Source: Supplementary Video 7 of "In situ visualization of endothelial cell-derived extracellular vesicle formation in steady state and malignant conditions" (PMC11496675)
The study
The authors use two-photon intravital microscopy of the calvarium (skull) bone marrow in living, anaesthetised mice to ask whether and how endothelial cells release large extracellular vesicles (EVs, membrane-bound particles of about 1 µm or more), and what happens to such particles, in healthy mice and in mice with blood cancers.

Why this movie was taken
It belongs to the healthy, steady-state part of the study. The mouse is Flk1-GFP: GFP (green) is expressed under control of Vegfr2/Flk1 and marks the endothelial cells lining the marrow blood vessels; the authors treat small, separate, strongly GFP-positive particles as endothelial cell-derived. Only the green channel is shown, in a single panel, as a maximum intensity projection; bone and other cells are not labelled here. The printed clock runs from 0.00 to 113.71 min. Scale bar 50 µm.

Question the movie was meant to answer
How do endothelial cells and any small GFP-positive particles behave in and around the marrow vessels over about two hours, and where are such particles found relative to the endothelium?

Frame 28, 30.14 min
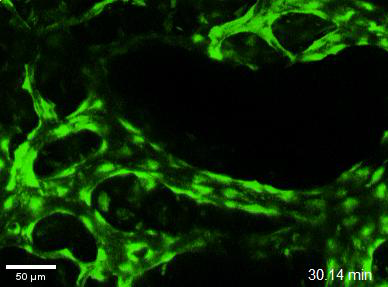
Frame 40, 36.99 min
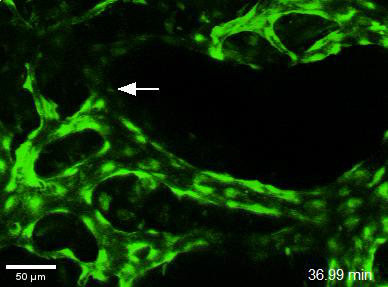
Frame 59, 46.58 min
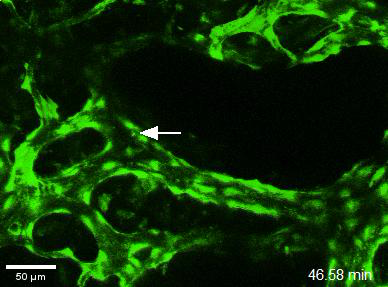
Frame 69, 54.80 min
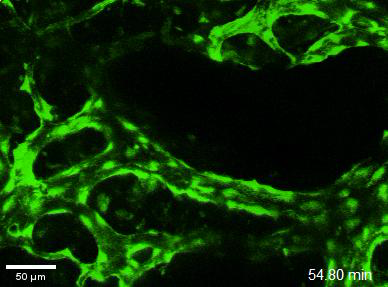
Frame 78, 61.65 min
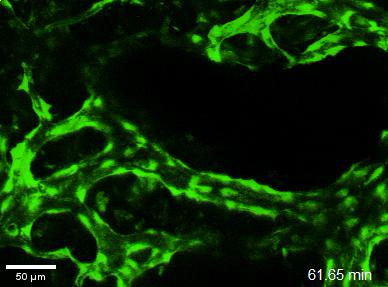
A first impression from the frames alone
The bright particle may first arise at the vessel wall rather than arrive there. Seen: the speck followed along the edge of the largest dark area is close to background through about 42 min and cannot be resolved where it overlaps a spindle cell at 43.84 min. At 45-47 min a thin GFP-positive line and an irregular speck lie at that cell. By 47.95 min a much brighter compact spot stands about 12 µm inward. Inference: the faint traveller and the bright spot may be two objects. The bright one could be a piece of the spindle cell's margin that thinned to a thread and came free, which would be the release event the study looks for. One particle moving up into focus would also look brighter. Neither a neck nor pinching is resolved.

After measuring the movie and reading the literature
Bright vessel particle is probably the arriving one
A small glowing particle that seems to appear suddenly inside a bone-marrow vessel is more likely the same faint particle that had been moving towards it than a newly shed one, because a weak spot can be followed across the wall cell in between, but the two-dimensional movie cannot prove it.

The tests that would settle this, a three-dimensional track and faster imaging, cannot be run on a projected movie, and the material-balance test that could be run is undecided. What follows concerns one event in one movie.

The first reader asked whether the bright particle came from the wall rather than arriving there. The observation holds in part. A dim speck travels down the edge of the large dark area from about 31 to 42 min, and a compact spot with about three times the integrated signal stands inside the vessel from 47.95 min.

The speck is not simply lost at the spindle cell. Each of the three overlap time points has a local excess: on the tip of the upper cell at 43.84 min, near the junction of the two cells at 45.21 min, and just inside the wall at 46.58 min. The first two survive fitting of local shift and gain, each as the largest of 23 residuals; the automatic detector missed the third. The first two have about the traveller's integrated brightness, and the rise follows. A particle crossing the cell would give this. The line between the cells, and a faint speck or line below the second one, were already present.

Brightness alone cannot separate one particle from two. In Video 2 a free particle dims 2.6-fold over two frames while moving about 2 px per frame; its earlier brightening is less secure because a second spot is nearby. Here the speck itself changes about fivefold between two time points. Stacks have 5 um spacing for particles of about 3.5 um, so depth is a plausible cause, but it is untested.

Several measurements go the other way. The step rises from 2-7 to 18-20 um per time point as the particle meets the cell. The spot then stays bright for 35 time points, which random sampling in depth would not give. The junction between the cells is dimmer at 50-53 min than before, though it had been fading since 27 min and the bridge recovers by 57.5 min. The absence of a leftover traveller is weak, because the detector often missed known spots. The lack of a bleb is weak too: one release example in Supplementary Fig. 4 has no labelled bleb and takes under 3 min.

I put one particle at 0.70, release from the spindle cell at 0.15, and a second free particle at 0.14. The source paper, the nearest work opened, already labels the movie as one trafficking EV and reports release elsewhere. Nothing biologically new remains, only a caution about identity in projected movies.

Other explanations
(A) A new particle shed by the spindle cell near 45-48 min: about 0.15. For: speed jump, lasting threefold rise, lower junction and bridge signal at 50-53 min. Against: an excess already at the upper tip at 43.84 min, about 20 px upstream; the junction was falling since 27 min and the bridge recovered by 57.5 min; whole-band signal did not fall (weak test). The lack of a visible bleb counts little: in Supplementary Fig. 4 the bleb label is readable in panels b, e and f only (3 of 6), and panel a shows an EV already away from its cell within one 2.8 min interval.
(B) A second free particle arriving by flow or from another depth as the traveller fades: about 0.14. For: speed jump; projection hides depth. Against: needs a coincidence. A leftover traveller was not seen after 42.5 min, but this is weak: the detector found the known traveller at only 6 of 9 time points from 31.5 to 42.5 min and failed to flag the bright spot itself at 46.58, 49.32 and 53.43 min.
(C) Display artefact, splice or drift: about 0.01. Frozen frames are identical copies, drift is under 4 px in total, and the spot lasts 35 time points. Chroma dilution makes small spots whitish; the rise remains in luma.
A passenger in or on an unlabelled leukocyte fits the best reading equally (GFP in and on immune cells, Fig. 3) and is untested in a single-channel movie.

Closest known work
PMC11496675 (source, opened) is the nearest: same movie, read as one travelling EV, with release of EVs from endothelium as its main finding. What is left as new is only a check of that tracking, with its limits; no new biology. PMC8384253 (opened, passages): endothelial EVs live in zebrafish, carried in flow and taken up by intravascular macrophages; differs in species, speed and lack of a wall-cell event in the passages read. PMC10897202 (search opening only, not opened): large EVs with NETs and endothelium in mouse vessels by intravital microscopy. PMC7603353 (search opening only, not opened): endothelial blebbing in living vessels, not free particles.

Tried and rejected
Width-summed kymograph of the spindle cells: spike at 45-47 min contaminated by arrow pixels and registration slipped before 25 min; redone with arrow masks. Green-channel apertures after 46 min lost pixels because the mask caught the whitish spot; replaced by luma. First Video 2 tracking followed the vessel wall; redone in a restricted window. The Video 7 fall to 469 at 95.9 min is not used, since the track is lost at the next time point. Search for a leftover traveller: kept only as weak evidence because of poor detector sensitivity. Attenuation as the whole explanation: not claimed, since the traveller dims at 38-40 min where the wall is brighter. The Video 2 rise at frames 57-58 was my first choice of control and is demoted because a second faint spot is present.

